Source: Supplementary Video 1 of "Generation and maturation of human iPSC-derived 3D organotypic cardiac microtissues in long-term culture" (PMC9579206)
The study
The authors differentiate human induced pluripotent stem cells (hiPSCs) towards the cardiac lineage as a 2D monolayer by switching WNT signalling on and then off with small molecules. On day 15 they dissociate the cells and let them aggregate in round-bottom ultra-low-attachment wells without any scaffold. The resulting 3D human organotypic cardiac microtissues (hOCMTs) are kept in long-term static culture and examined for cell content, structure, metabolism and function.

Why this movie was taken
It is a representative record of one hOCMT on day 53. It is plain transmitted light microscopy in a single greyscale panel, with no fluorescent marker and no drug treatment mentioned. The large dark body is the microtissue. The smaller body attached at its lower left and the material scattered in the background are not identified by the paper. The printed scale bar is 100 µm. The iPSC line used for this sample, the frame interval and the real duration are not stated, no clock is printed, and many frames in the file are duplicates.

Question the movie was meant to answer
What, if anything, does a microtissue of this age do when left without external stimulation?

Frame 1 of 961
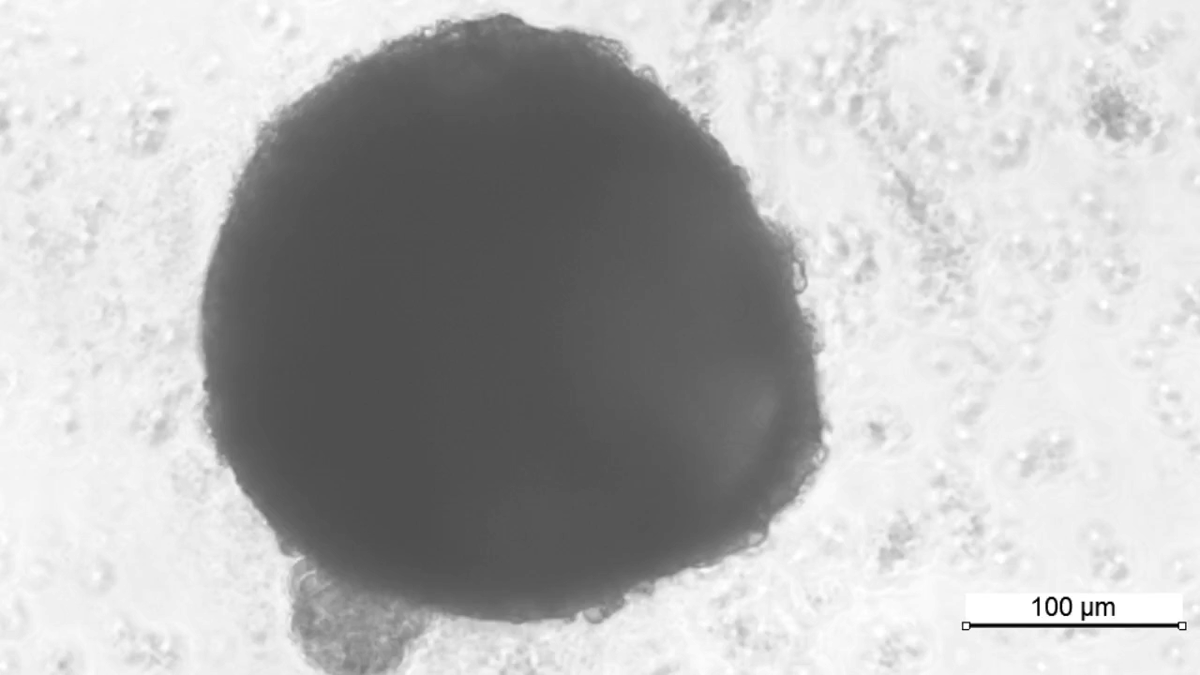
This hOCMT is a compact, scaffold-free ball of hiPSC-derived cardiac-lineage cells that has held together for weeks after aggregation, presumably through cadherin junctions and matrix the cells made themselves. It is roughly 280 µm across and nearly opaque, as expected of densely packed tissue several cell layers thick. A paler zone inside one flank lets more light through, so the tissue there is probably thinner or looser, perhaps with a small cavity. Small rounded profiles stud the rim, likely surface cells or blebs. The attached lobe is more translucent, and its identity is unknown; the scattered background material may be shed cells or debris.

In other hiPSC cardiomyocyte preparations, weak inward-rectifier current, HCN current and calcium cycling through the sarcoplasmic reticulum and the sodium–calcium exchanger let cells depolarise without a stimulus. Gap junctions spread the action potential, L-type calcium entry triggers further calcium release, and sarcomeres shorten together until calcium is pumped away.

The movie asks whether such automaticity and coupling persist at day 53: unpaced beating should pull the rim and internal texture inward and let them recoil repeatedly. The tissue is intact with a well-defined edge, but one frame cannot show whether it is resting, contracting or quiescent.

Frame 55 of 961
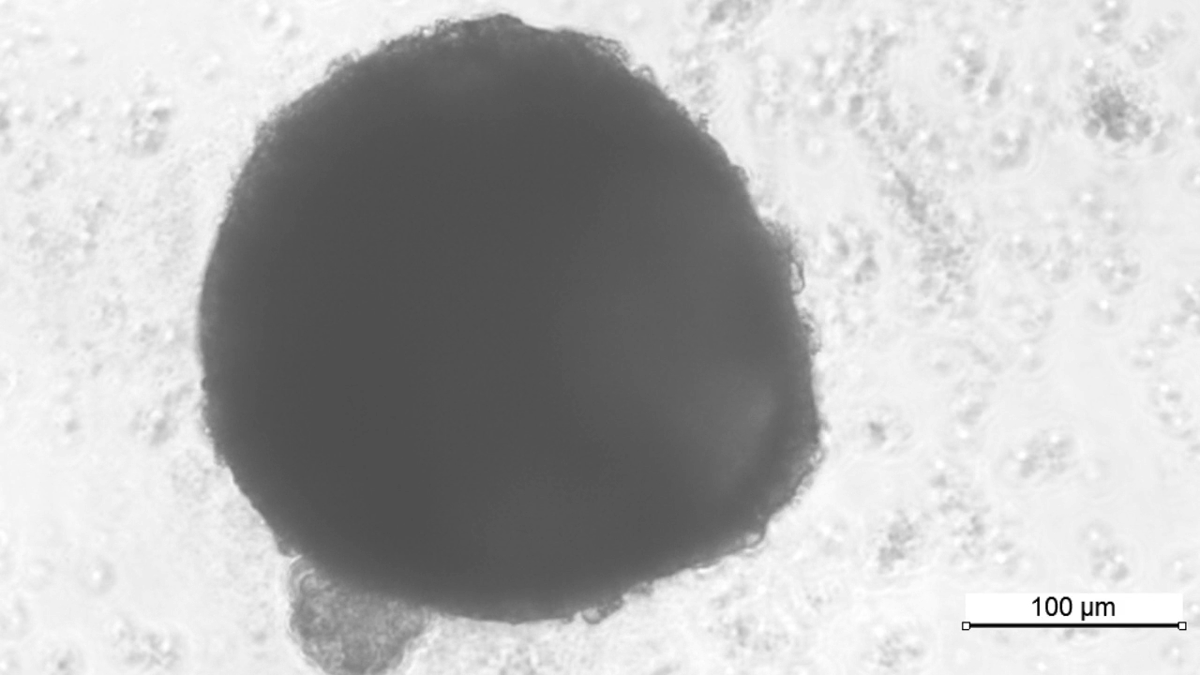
The microtissue moves without any external stimulus, most likely in a contraction–relaxation cycle of coupled cardiomyocytes. Both flanks shift the same way by about 5 µm, toward the paler side, stay displaced for a while, then swing back together to slightly past their starting position. The background material stays put, so the stage did not move. The attached lobe shifts less, perhaps because it is more firmly anchored.

The body's width barely changes, so the ball mainly rocks, as it would if sarcomeres shortened unevenly against a contact point with the dish. The paler zone brightens while the tissue is displaced and dims on return, which suggests that the tissue there also deforms or tilts, changing the light path.

The return is faster than the outward shift. Contraction usually outpaces relaxation in cardiac muscle, so the return might be the active stroke, but the frames cannot settle that. One excursion does not establish rhythm, and fluid drift remains possible until the movement repeats.

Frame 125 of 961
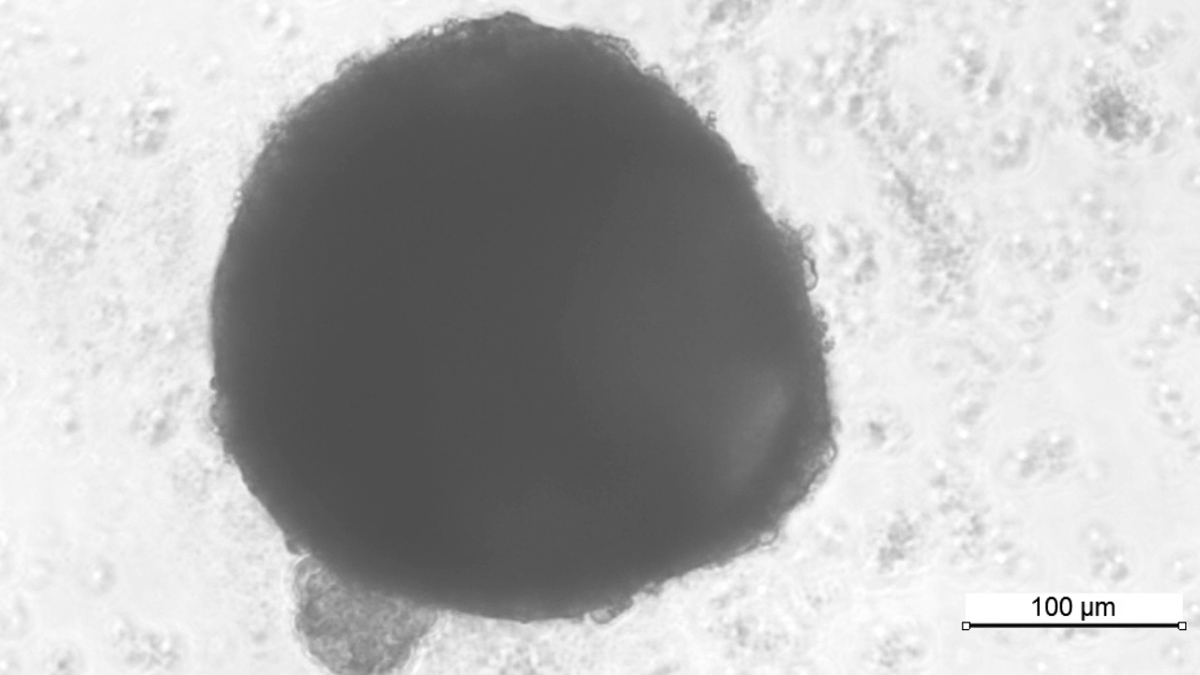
The microtissue repeats its movement without stimulation, which makes spontaneous beating of coupled cardiomyocytes much more likely than fluid drift. It moves 6–7 µm toward its paler side by about frame 79, holds briefly, is thrown back by frame 87 and stays there to about frame 107, then eases out again to nearly the same place by frame 125 while the background stays fixed. Similar excursions suggest that much of the contractile tissue is recruited each time, probably through gap junctions, although transmitted light does not show calcium or voltage.

Both flanks again travel together and the width hardly changes, so the visible result is mainly rocking. The attached lobe follows by about half as much, as if pulled along or tethered; nothing here shows that it beats itself. The paler zone sharpens and brightens in each outward phase, so tilt or local deformation there is tied to the cycle.

My suggestion that the faster return is the active stroke gains support: the return covers more than 5 µm at once, whereas each outward movement is spread over several steps. In single hiPSC cardiomyocytes contraction takes less time than relaxation (PMC3984432). Two cycles cannot establish a regular rhythm.

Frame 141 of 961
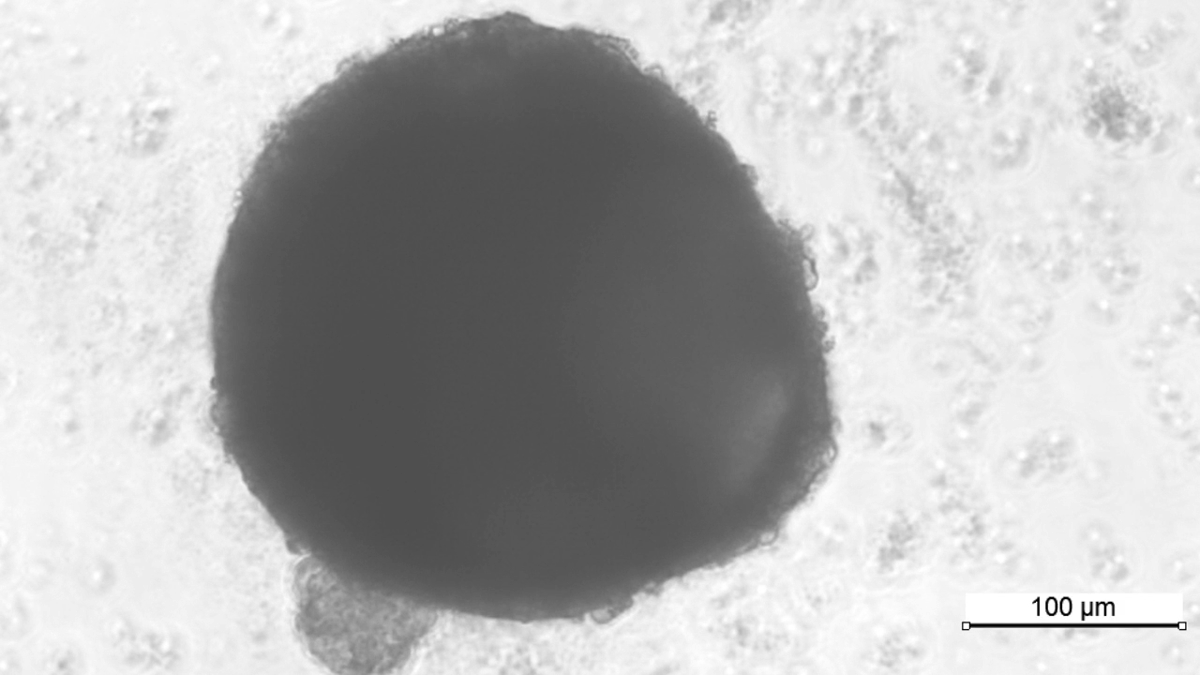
The microtissue pauses in its displaced position: from frame 125 to 141 the rim, the surface cells on the paler flank and the attached lobe stay in place, and the paler zone remains bright with no clear trend. The tissue therefore dwells at this end of the swing, as it did in the first excursion, rather than rocking continuously. Duplicate frames may stretch the apparent length of the pause.

Two explanations fit. The cardiomyocytes may be holding tension while cytosolic calcium stays high, or they may be relaxed and slowly depolarising toward the next spontaneous action potential, with the displaced position being the true rest position. In other hiPSC cardiomyocyte preparations beating slowly, the relaxed interval is usually longer than the contraction, so how long the tissue stays at the opposite end would help decide. This stretch adds no new beat and does not show which phase is active.

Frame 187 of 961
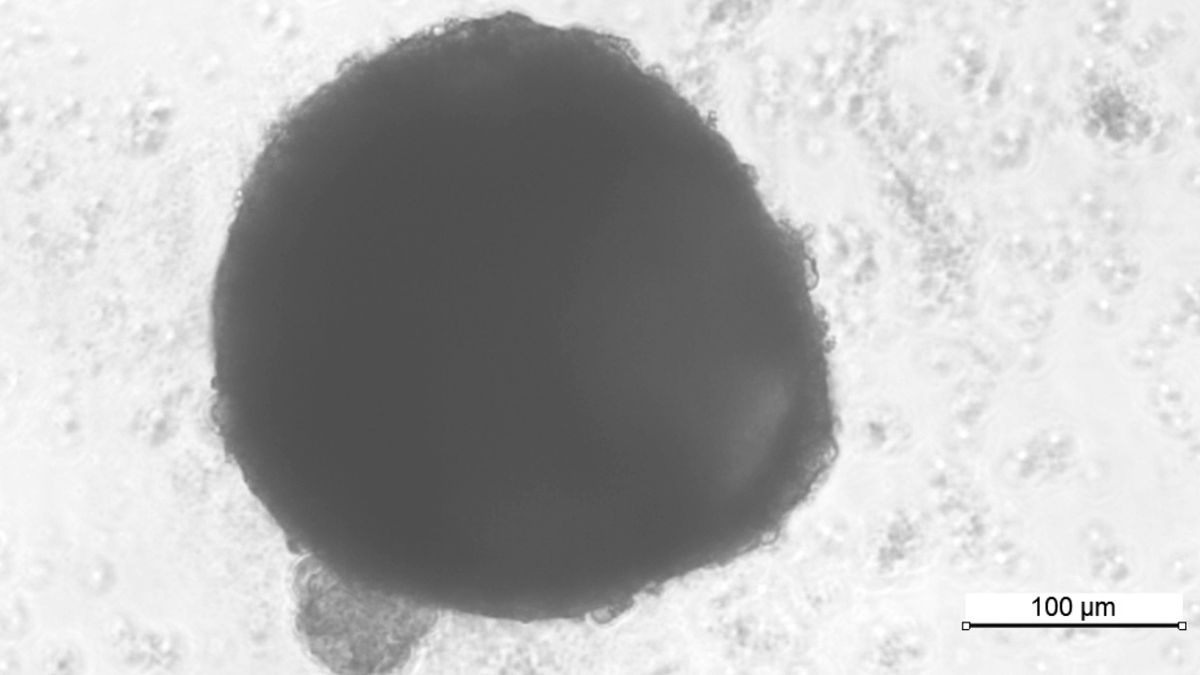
The microtissue beats again without stimulation, and the timing now points to its active stroke: around frame 149 both flanks swing 7–8 µm away from the paler side, by frame 156 they are back to within about 1 µm, and the last micrometre is recovered before frame 187. In other slowly beating hiPSC cardiomyocyte preparations the contracted state is the shorter one (PMC3984432), so the brief excursion is probably systole and the long-held position toward the paler side diastole. Frame 1 probably caught the tissue part-way through relaxation.

The paler flank travels a fraction of a micrometre further inward than the opposite flank, suggesting a little shortening on top of the rocking, and its translucent zone dims, as if that tissue thickens or tilts. The attached lobe follows by 3–4 µm, about half as far, as if dragged. The close return to one resting shape suggests elastic recoil as calcium is pumped away, although calcium is not imaged. Regularity remains unproven.

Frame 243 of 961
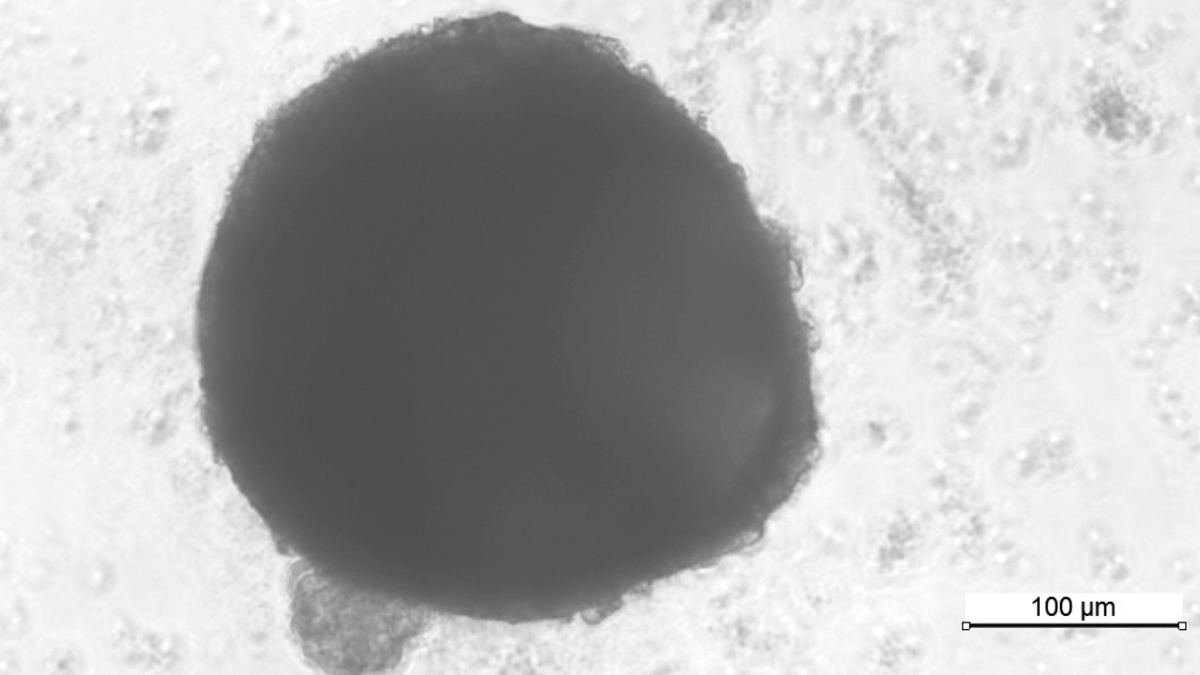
The microtissue makes two more unpaced excursions, both of full size. By frame 196 both flanks have moved 2–3 µm away from the paler side, the paler flank slightly ahead, and by about frame 200 they reach about 7 µm. They are still 3–4 µm displaced at frame 206 and ease back to rest by frame 224. Rest holds through frame 234, then a first 1–1.5 µm of movement is followed by a 7–8 µm swing by frame 243. The quick stroke and slower return support reading this direction as systole: calcium release probably recruits sarcomeres abruptly, and relaxation follows as calcium is pumped away.

Matching amplitudes suggest that much the same cardiomyocytes are recruited each time. Strokes near frames 143, 199 and 243 hint at a roughly regular pacemaker, although duplicates blur the timing.

At full excursion the paler zone dims again, while the width falls by less than 1 µm, so rocking still dominates. Both early phases already show that narrowing, so slight shortening may lead the rocking. The attached lobe moves 3–4 µm, consistent with passive dragging.

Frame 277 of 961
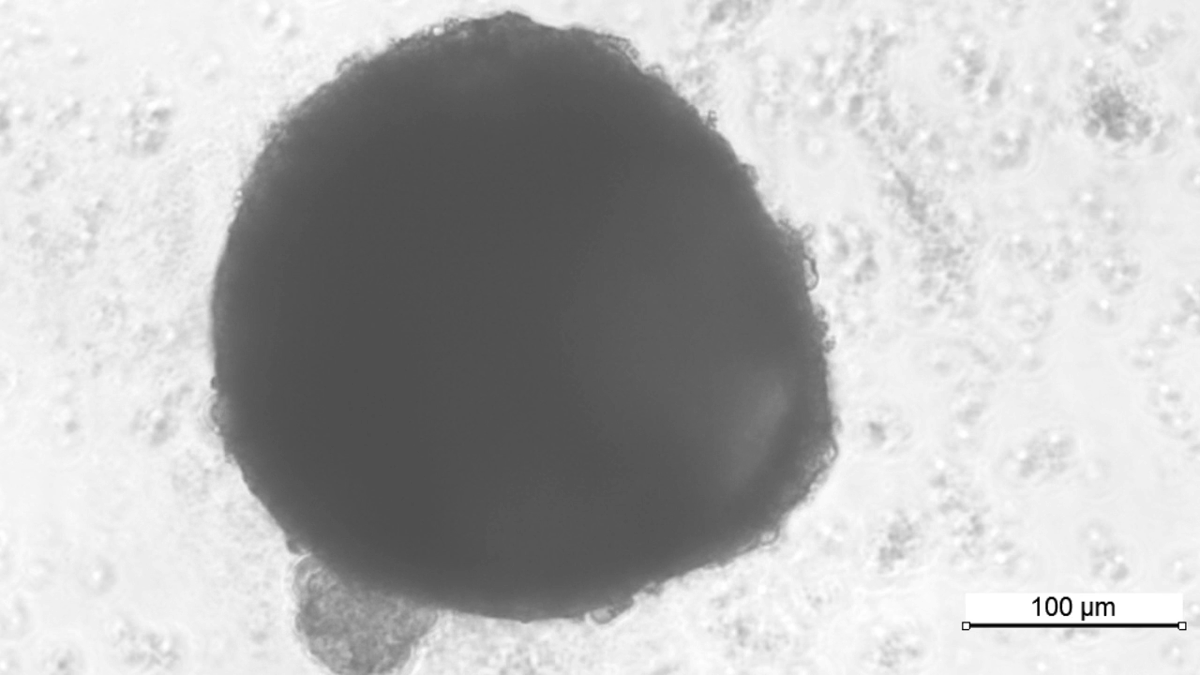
The microtissue relaxes from the contraction seen at frame 243, and this return can be followed in more detail than before. It stays contracted through about frame 249, eases back by 1–3 µm between frames 254 and 260, covers most of the remaining distance by frame 266, then rests through frame 277. Both flanks travel about 7 µm toward the paler side with almost no change in width, while the attached lobe follows by about 3 µm. The paler zone brightens and sharpens as the tissue returns.

A delayed, graded return fits sarcomeres losing tension as calcium is pumped back into the sarcoplasmic reticulum and expelled by sodium–calcium exchange, with elastic matrix and the contact point probably pulling the ball back. Calcium is not imaged.

This beat stays displaced much longer than the one near frame 149, so my argument that contraction is the briefer phase is weakened; the quick stroke and slower return are now the better evidence. Duplicate frames may distort both durations.

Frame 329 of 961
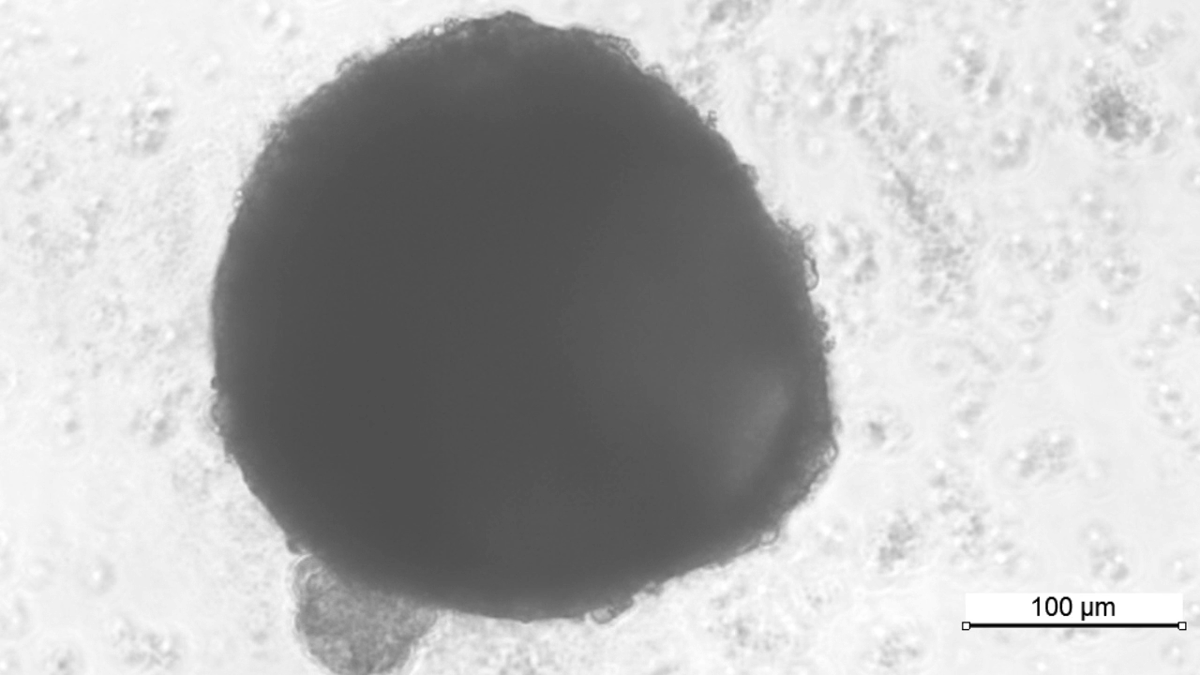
The microtissue completes another unpaced contraction–relaxation cycle and recovers its resting shape, so frames 277 and 329 match although a beat lies between them. By frame 286 both flanks have moved roughly 4 µm away from the paler side, and by frame 294 about 7–8 µm. They return partway by frames 303 and 312, reach rest by about frame 320 and stay there. The slower recovery again fits sarcomere tension fading as calcium is cleared, with elastic recoil, although neither is measured.

Full strokes near frames 143, 199, 243 and 291 are now spaced by about 44–56 frames, stronger evidence for a fairly regular intrinsic pacemaker; the real rate is unknown.

The width narrows by about half a micrometre when the swing is only half complete, again suggesting that a little shortening comes first. The translucent zone dims and recovers with the cycle, while the attached lobe shifts about half as far as the body, consistent with passive dragging.

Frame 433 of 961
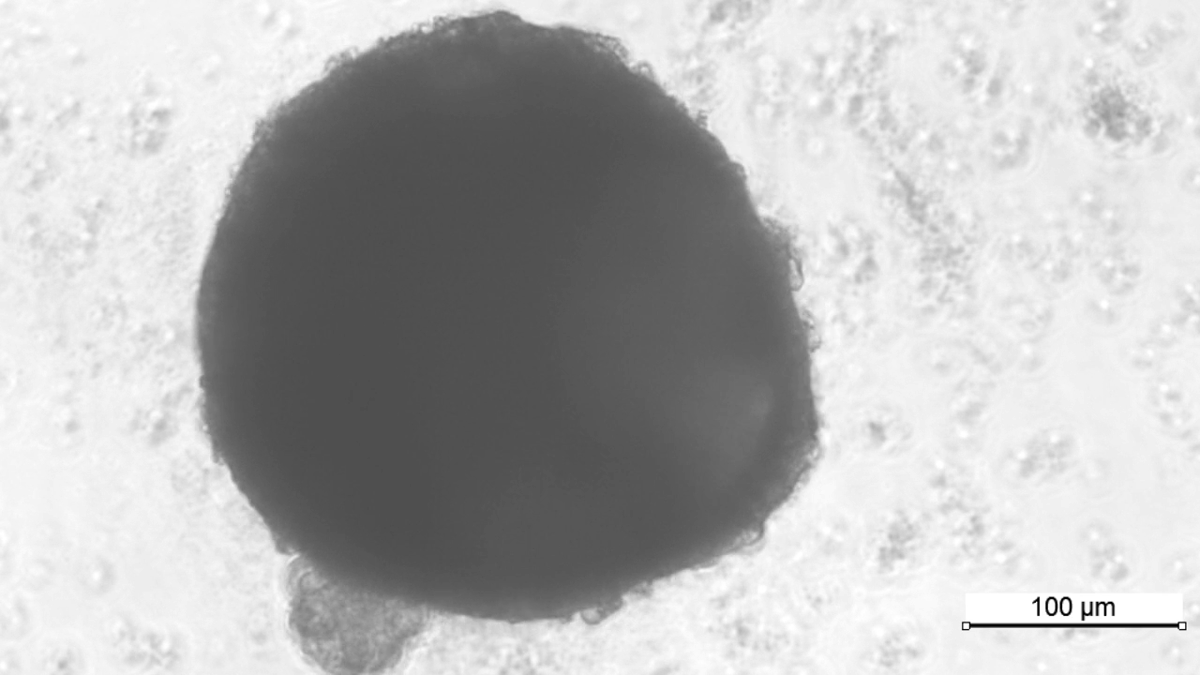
The microtissue contracts three more times without stimulation, with strokes at about frames 339, 387 and 433, and relaxes in between, to within 1 µm of rest by frame 364 and again by about frame 417. Each time both flanks swing about 6–8 µm away from the paler side, and the translucent zone loses its sharp bright streak, then regains it at rest. This repeatable amplitude shows no sign of failing recruitment or run-down, as expected if gap junctions engage much the same cardiomyocytes each time.

The strokes are 46–48 frames apart, so the intrinsic pacemaker keeps its rhythm. Each swing is nearly complete as soon as it appears, whereas the recoveries step down over 20 frames or more, which again favours this direction as systole, with tension fading as calcium is probably cleared.

The width changes by only about half a micrometre, so rocking still dominates. The attached lobe shifts about 4 µm at frame 433, again consistent with passive dragging.

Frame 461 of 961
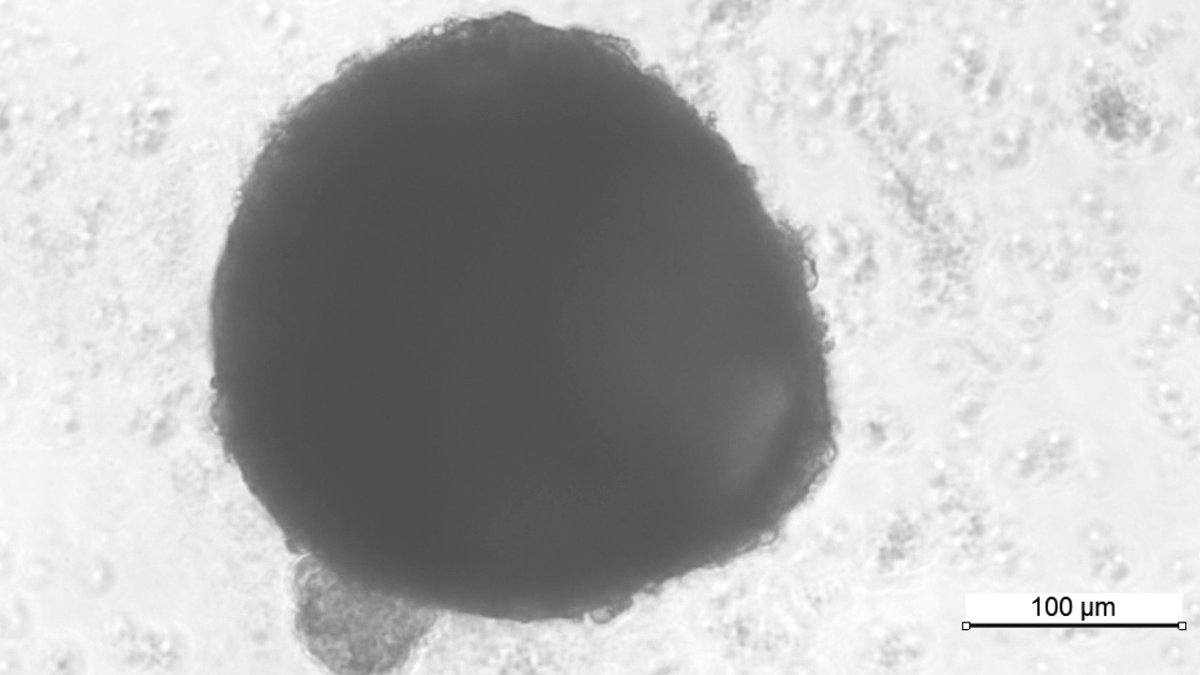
The microtissue relaxes from the contraction seen at frame 433, and no new beat begins. It stays contracted through about frame 445, returns roughly 5 µm by frame 447, then creeps most of the remaining 2 µm to its resting position by frame 461. The hold, rapid release and slow tail would fit cytosolic calcium staying high, then being cleared while sarcomere cross-bridges detach, with passive tissue and the contact point finishing the recoil. None of these is measured, and duplicate frames could make the steps look more abrupt.

Most of this return is sudden, so the contrast with the stroke is smaller than in earlier beats. The late tail still makes the recovery slower than the stroke, which was complete by its first appearance at frame 433, so the swing away from the paler side remains the probable systole.

The translucent zone regains its streak during the main return, which ties its change to the same movement. The body widens by less than 1 µm, so shortening is slight beside the rocking. The attached lobe follows by 3–4 µm, still consistent with passive dragging.

